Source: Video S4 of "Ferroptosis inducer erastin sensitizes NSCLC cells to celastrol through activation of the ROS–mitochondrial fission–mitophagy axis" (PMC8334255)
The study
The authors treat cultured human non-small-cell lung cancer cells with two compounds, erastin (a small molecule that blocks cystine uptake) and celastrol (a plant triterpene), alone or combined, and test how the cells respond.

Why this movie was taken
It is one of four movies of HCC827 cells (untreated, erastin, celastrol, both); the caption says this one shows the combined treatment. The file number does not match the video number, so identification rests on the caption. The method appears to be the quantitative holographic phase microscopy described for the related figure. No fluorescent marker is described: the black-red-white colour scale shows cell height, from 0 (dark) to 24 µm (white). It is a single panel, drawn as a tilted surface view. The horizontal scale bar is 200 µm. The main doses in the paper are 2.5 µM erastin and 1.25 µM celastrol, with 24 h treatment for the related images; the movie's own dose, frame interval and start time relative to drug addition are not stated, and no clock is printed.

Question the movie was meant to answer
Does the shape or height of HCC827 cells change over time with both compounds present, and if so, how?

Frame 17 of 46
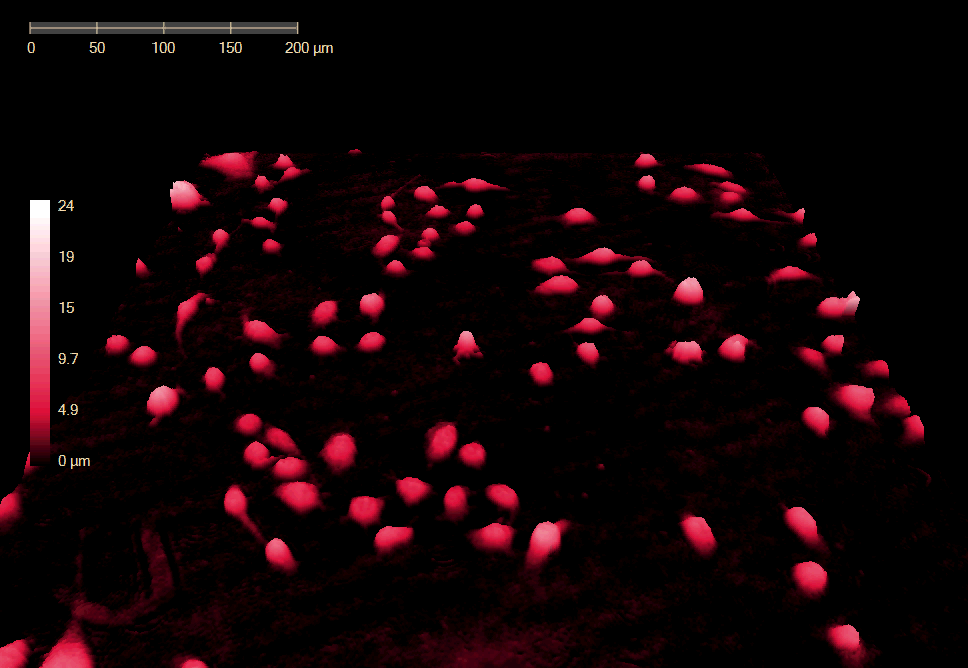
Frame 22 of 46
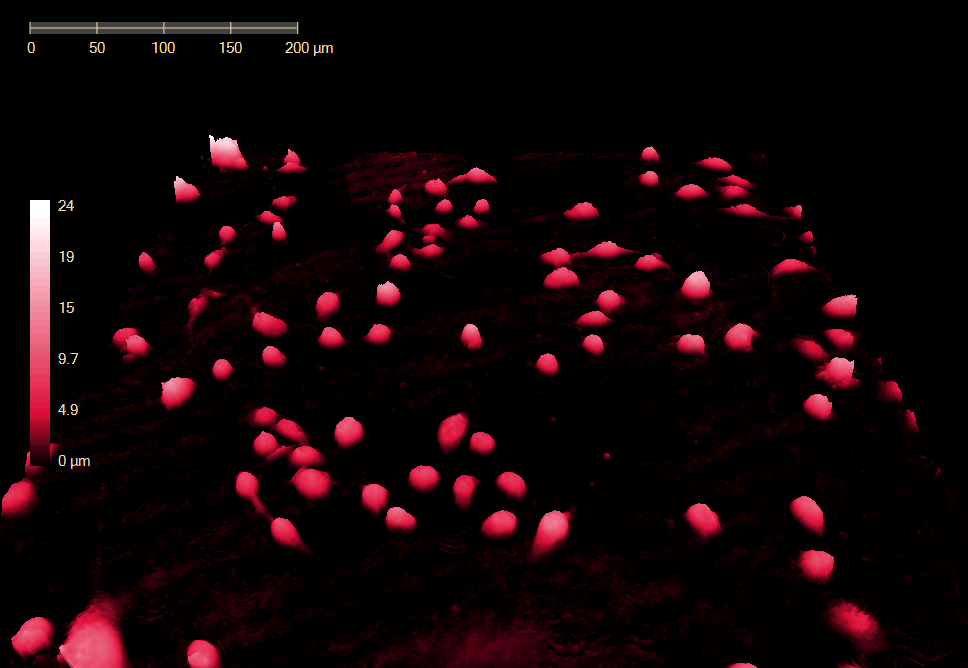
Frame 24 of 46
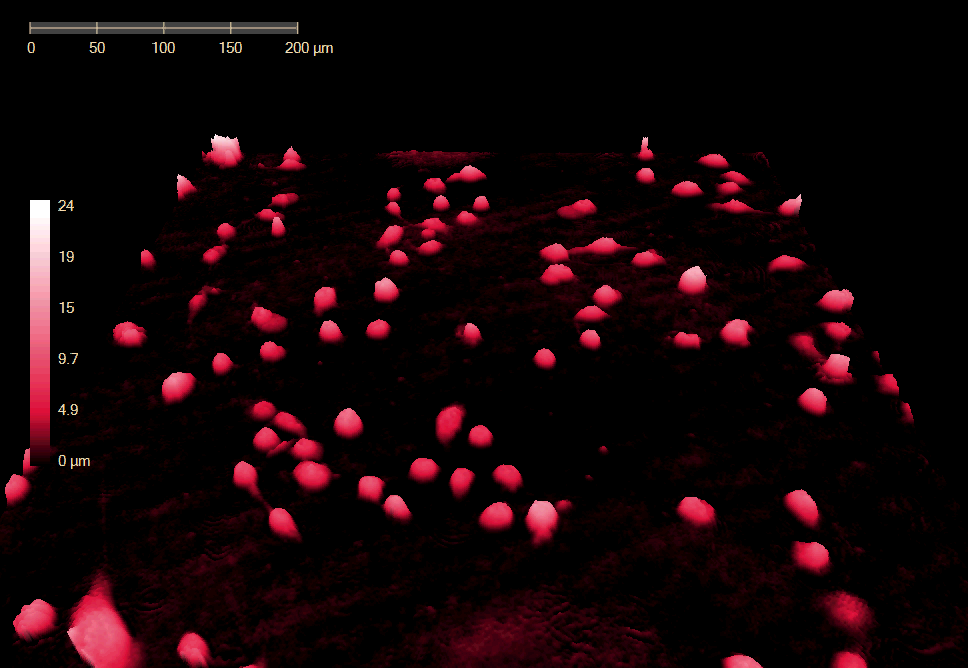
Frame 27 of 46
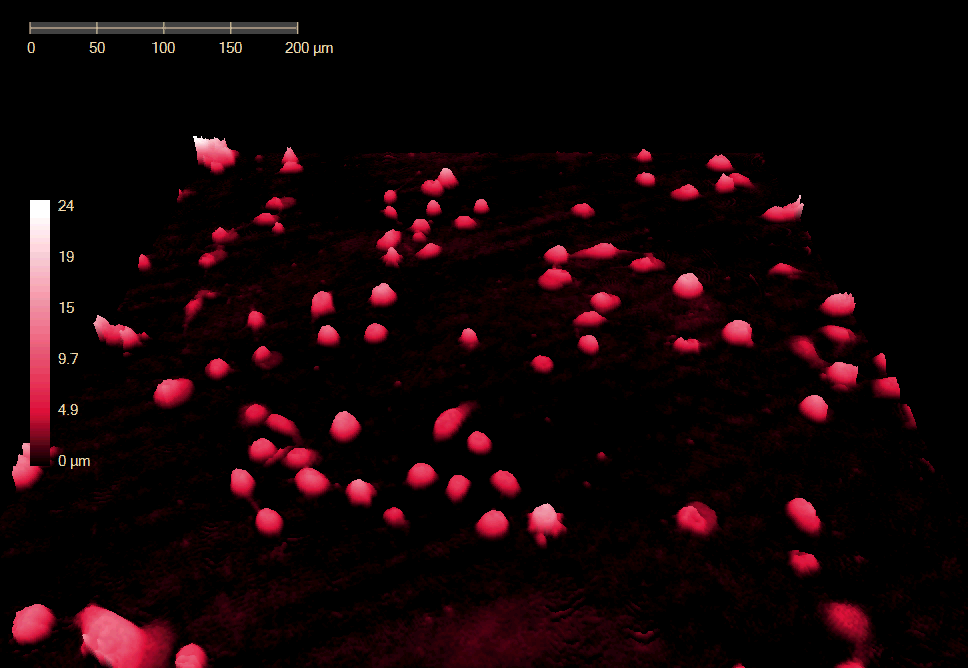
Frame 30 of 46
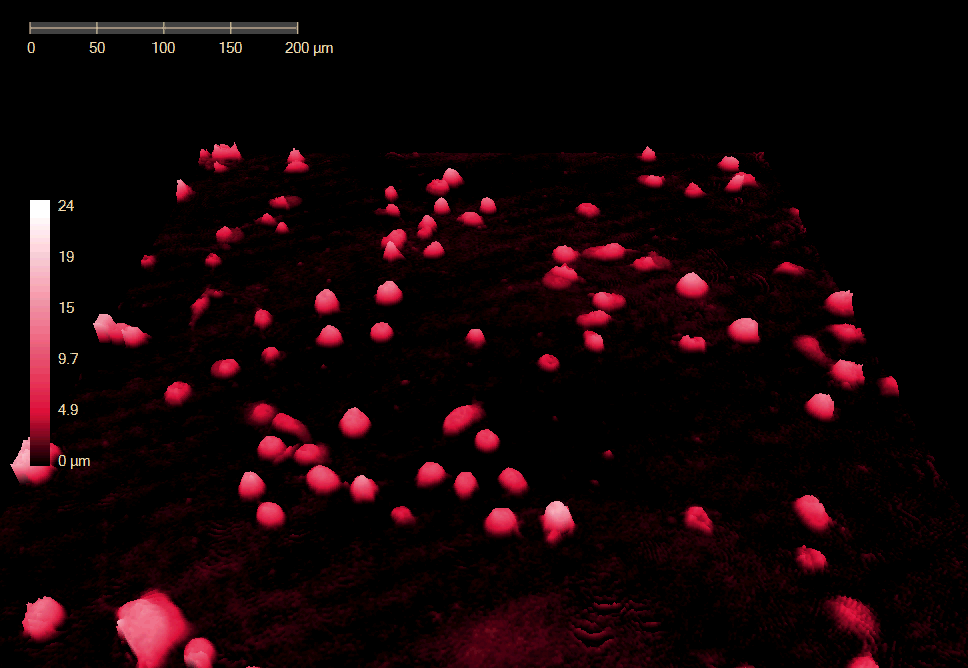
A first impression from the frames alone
Two separate cells survive a first blebbing bout, then fail on a second. Seen: the small rear cell carries a side lobe around frames 18-21, is smooth at 22, grows a broad dim lobe at 25-27 and is a small remnant at 28. The notes describe these as separate events, but the contact sheets show one continuous cell. The mid-field cell follows a similar course: lobes at 17, smooth by 19, a new lobe at 24 and lasting loss of signal by 25. Established: cells can pull blebs back by rebuilding cortex, and ESCRT-III repair can delay lytic death. Inference: the first bout may be a repaired injury that uses up limited repair capacity, so it could predict death several frames ahead. Two cells cannot establish this.

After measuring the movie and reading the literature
Two blebbing cells smoothed over before collapsing
In one movie of drug-treated lung cancer cells, 2 of 45 collapsing cells clearly drew in ragged bulges without losing measurable signal and collapsed a few frames later; whether any wound was repaired is untested, and earlier bulging was not shown to predict collapse.

What could not be tested comes first. The movie has no dye, actin marker or repair reporter, so it cannot show whether a membrane was injured or mended. I did not track cells in the celastrol-only movie or compare times to loss.

Cells treated with erastin plus celastrol round up, grow taller and often collapse to small remnants. The first reader named two cells and proposed that each survived a first blebbing bout and failed on a second.

I converted colours to height and traced both. The mid-field cell fits. It is ragged around frame 17 and smooth at 19-21, bulges again at 22-24, then loses about half its signal for good. The first bout costs no measurable signal. The rear-left cell fits less well. A dim skirt vanishes by frame 22, but a solid shoulder is already there and grows without a break into the pale balloon of frame 27; about 60% of the signal is then lost. That may be one drawn-out event. A third cell blebs at 24-31, is smooth at 32-33 and collapses at 34 with no second bout. So the two-bout course is clear in one cell, and bleb, smooth, collapse is clear in 2 of 45 flagged collapsing tracks.

Does a resolved bout mark cells that will collapse? In 88 shuffled windows, such lobes appeared in 3 of 44 before collapse and 2 of 44 controls, or 7 against 2 on generous scoring (P=0.16). The generous count and the outline medians lean toward the idea, but counted by cell the fractions are 6 of 38 and 2 of 15, which lean the other way. The test is weak: few controls, imperfect tracking, incomplete blinding. Both lobed control cells kept their signal to the end, but their later fate is unknown. One blebbed cell in the celastrol-only movie seems to spread again.

The simplest reading is reversible blebbing in stressed rounded cells, followed by a separate lytic-looking end. Rupture is inferred; the paper's roughly 48% PI-positive cells agree with it. The paper describes only altered, smaller, rounder cells. The nearest known result, PMC6994697, already shows blebs, swelling and steep mass loss at rupture; recovery from blebbing is known in neuronal cells, and ESCRT-III delay of death in other settings. What remains new is a short smooth pause in two cells. I rate it low.

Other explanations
1. First injury repaired by ESCRT-III that uses up repair capacity (about 0.07). For: ESCRT-III delays lytic death in other settings; lenient scoring leans this way. Against: no measurable loss in the first bout in 2 cells, no significant excess of earlier bouts before collapse. Small leaks would be invisible to summed phase height, so it is untested, not excluded.
2. One continuous terminal blebbing phase, coarsely sampled, seeming smooth in between (about 0.15; the likelier reading for cell A, whose shoulder at frame 22 runs into the final lobe). Against it in cell B: three smooth frames, 19-21. Frame interval is unknown, so unseen blebs between frames are possible.
3. Phase or rendering fault in tall cells, or parts hidden by the tilted view (about 0.05 as full explanation). For: ragged, spiky bases appear in tall cells such as cell B (about 14-16 um). Against: signal stays steady through the bout and the typical cell does not jump.
4. Apoptotic blebbing with secondary necrosis (about 0.08). Not separable in these pixels. Against: the paper reports no annexin V increase, no caspase-3 cleavage and no zVAD rescue.

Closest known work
Nearest, opened: PMC6994697, time-lapse quantitative phase imaging of dying prostate lines. Same: blebs, swelling, then rupture as a steep drop in cell mass. Differs: other drugs and cells; the passages read do not describe a smooth pause between blebbing and loss. What is left as new is only that pause, in 2 cells here.
PMC4372376 (opened): holographic microscopy with annexin V/PI. Same: growing cytoplasmic blebs with membrane intact, translucent swollen cytoplasm, disruption; abstract notes oncosis is potentially reversible. Differs: passages read do not track resolved blebs to later death.
PMC10329692 (opened): stressed neuronal cells recover from marked membrane blebbing once ethanol is removed. Same: blebbing can be reversed. Differs: stressor removed, neuronal line, recovery and not delayed death.
PMC8167089 (opened): erastin-1/RSL3 ferroptosis with a single swelling bleb, membrane breakdown, CHMP4B puncta and delayed death. Differs: ferroptosis, which the source paper argues against; no two-bout course in passages read.
PMC9622947 (opened): review of ESCRT repair delaying death.
Abstracts only: PMC4632591 and PMC7817837 on bleb retraction; PMC4196165, celastrol paraptosis.

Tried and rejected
First height inversion mapped black to 24 um because the bar crop included black rows; redone. Persistent-loss detection in the other movies flagged 9/37, 27/72 and 27/67 long tracks (celastrol, untreated, erastin), many with ratios near 0.5, which I take to be mostly divisions or segmentation splits without having checked each; it was not used as a control death rate, and it shows that the detector is unspecific. Solidity was noisy: the lowest control values come mostly from one irregular object (windows 1, 52, 78, 84 look the same). Fig. 1G fields do not visibly match the movie, so frame time could not be fixed.

